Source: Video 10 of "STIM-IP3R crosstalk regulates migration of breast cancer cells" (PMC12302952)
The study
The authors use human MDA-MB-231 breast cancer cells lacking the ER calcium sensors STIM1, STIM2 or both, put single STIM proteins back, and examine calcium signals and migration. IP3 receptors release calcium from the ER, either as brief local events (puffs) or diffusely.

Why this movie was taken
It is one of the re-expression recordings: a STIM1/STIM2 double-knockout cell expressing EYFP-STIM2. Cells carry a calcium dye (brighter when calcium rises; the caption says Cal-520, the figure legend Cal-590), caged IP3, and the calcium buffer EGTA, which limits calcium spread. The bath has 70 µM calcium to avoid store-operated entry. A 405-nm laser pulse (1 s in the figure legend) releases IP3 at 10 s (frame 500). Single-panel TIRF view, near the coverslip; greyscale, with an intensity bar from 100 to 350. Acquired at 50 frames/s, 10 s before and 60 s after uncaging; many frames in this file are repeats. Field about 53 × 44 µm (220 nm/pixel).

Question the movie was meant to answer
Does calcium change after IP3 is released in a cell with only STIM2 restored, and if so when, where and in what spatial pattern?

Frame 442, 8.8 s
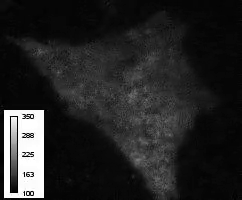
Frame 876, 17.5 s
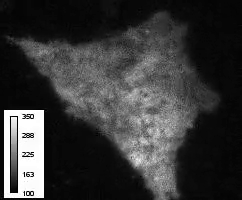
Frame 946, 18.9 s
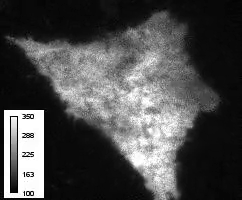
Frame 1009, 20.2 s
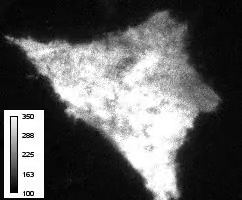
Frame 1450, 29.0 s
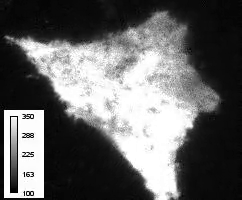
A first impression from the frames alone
Calcium rise is fastest about 8 s after the IP3 flash has ended. Photoreleased IP3 should be highest at the end of the roughly 1 s flash (about 11 s). The dye instead climbs slowly to about 14.6 s, accelerates, is steepest near 19.1 s and peaks near 23 s, with no travelling front. A brief IP3 pulse alone does not predict this late, synchronous acceleration. Possible causes, all inference: calcium feedback on dispersed IP3 receptors; calcium-activated PLC making a second wave of IP3; free EGTA becoming saturated, so that a steady flux looks like an accelerating rise; or slow involvement of STIM2. These differ in whether release itself speeds up or only free calcium does.

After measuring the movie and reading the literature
Late calcium surge after IP3 release: already plotted
In this one cell, calcium creeps up with small local puffs after a flash releases a long-lived IP3 analogue and then surges nearly everywhere at once about nine seconds later, a time course that the source paper already plots and that a steady leak filling a calcium buffer can reproduce.

Untested first: nothing here measures ER calcium, IP3 or EGTA, so no mechanism can be proven, and this is one cell.

The late surge is real. In unclipped pixels, the signal steps up at the flash, creeps upward, is steepest at 19.2 s and peaks at 23.0 s. The slope grows about 30-fold without a break at 14.6 s. All 175 blocks reach twice the post-flash level with an SD of 0.16 s and no clear front, although the upper lobe tends to lead. The slow phase contains puffs, mainly at one site, which the first reader missed.

The puzzle built on it does not hold. The Methods name ci-IP3/PM, whose product is slowly metabolised and stays elevated for minutes. The flash is brief but the stimulus is sustained.

One of the first reader's candidates, EGTA filling, is sufficient. A constant release rate with EGTA and a saturable dye fits as well as accelerating release in 5 of 6 comparisons (rmse 0.024-0.028) and worse in one (0.040 against 0.029). A narrower model had favoured acceleration, and that preference did not survive. In Fig. 4 C, described without EGTA, average responses rise promptly with no 8 s foot, in other genotypes. EGTA has also been suggested to delay global signals. Feedback on release remains possible.

Puffs alone look insufficient, with limits. Main-site peaks number 2, 4, 5 and 3 per 2 s before 18 s, and large transients nearly vanish in the steepest interval. Injected small puffs were mostly missed after 18 s, so small ones cannot be excluded.

Of five other movies, the STIM1 rescue cell shows the surge (15.0 s), STIM1 D76A a slower version, and S1KO, WT and dKO do not. This agrees with the paper's view that STIM expression restores a global rise. It does not show that STIM2 activation sets the delay, and D76A, which does not respond to depletion, speaks against depletion sensing being required for the shape.

The paper already plots the result. The STIM2 trace in Fig. 6 D has the same puffs, rise, peak, late hump and pre-flash blip, so it is very probably this recording; the Fig. 6 G average of 23 cells also steepens about 8 s after UV. The nearest other paper, Lock and Parker 2020, describes puffs followed by diffuse release in HEK cells. What is left is a caution: with EGTA loaded, an accelerating trace is not evidence that release accelerates.

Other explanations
1. Calcium feedback on IP3 receptors so that release accelerates (about 50% as a contributor; not exclusive with buffer filling). For: fits equally well, with release rising 1.3- to 4.8-fold to 19.5 s depending on assumptions; better in 1 of 3 fits to 21 s. Against: not needed in the other 5 of 6 fits.
2. STIM2 activation by ER depletion switching on diffuse release, the paper's explanation (about 25% as what sets the delay). For: surge absent in the WT and dKO cells (2 of 2), agreeing with group averages. Against: the depletion-insensitive STIM1 D76A cell also accelerates slowly; without EGTA all genotypes, dKO included, rise promptly.
3. Puffs adding up (about 15%). For: transients occur through the foot and near 17.4-18.3 s at the main site, and a local event in the upper lobe at 17.64 s precedes its rise. Against: the fraction of block samples with a >15% positive transient is flat (1.3% at 10.3-12 s, 1.4% at 15-16 s, 1.3% at 17.5-18 s), then falls to 0.1% at 19-19.5 s, the steepest interval; negative excursions are about as frequent, so this index does not isolate puffs. Small puffs cannot be excluded late: injected 40-level events were found 7/24 at 18-19 s and 1/24 at 19-20 s; 80-level events 24/24 and 20/24.
4. Calcium-activated PLC making more IP3 (about 5%): not needed with persistent i-IP3; untested.
5. Store-operated entry (under 5%): bath 70 uM calcium; untested.
6. Display clipping, drift, frame repeats (under 2%): excluded by the checks given.

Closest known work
PMC12302952 (opened): same experiment, time course plotted in Fig. 6 D and G. Left as new: only the numbers, and the check that constant release with EGTA can give the shape.
PMC7253181, Lock and Parker 2020 (opened in part): nearest other paper. HEK cells, i-IP3; puffs on foot and rising phase, then a continuing diffuse rise. Differs: example cell peaks within about 5 s, no STIM manipulation.
PMC5702060 (opened in part): ci-IP3 with EGTA in HEK293; puffs after 0.42 s, later global signals, EGTA suggested to delay them. Differs: no analysis of rise shape in the passages read.
PMC8302619 (opened in part): ci-IP3, Cal-590 and EGTA, a slow buffer that limits regenerative spread. Differs: about KRAP.
PMC4266619 (search opening only): STIM1 positively regulates IP3-receptor release in endothelial cells.

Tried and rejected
My earlier reading that the model mildly favours accelerating release is withdrawn after the wider fit. My earlier statement that puffs do not multiply before the surge (detector counts 4, 3, 6, 5 per 2 s) is narrowed: the detector missed repeated peaks at the main site, where counts are 2, 4, 5, 3. First puff detector was edge-dominated with equal negative events. The block-transient index was not puff-specific. Puff duration cannot be measured at 0.12 s sampling; puff width (sigma 0.9-1.8 um) had no clean trend. No break at 14.6 s. Fitted concentrations are not estimates (parameters trade off or reach bounds).

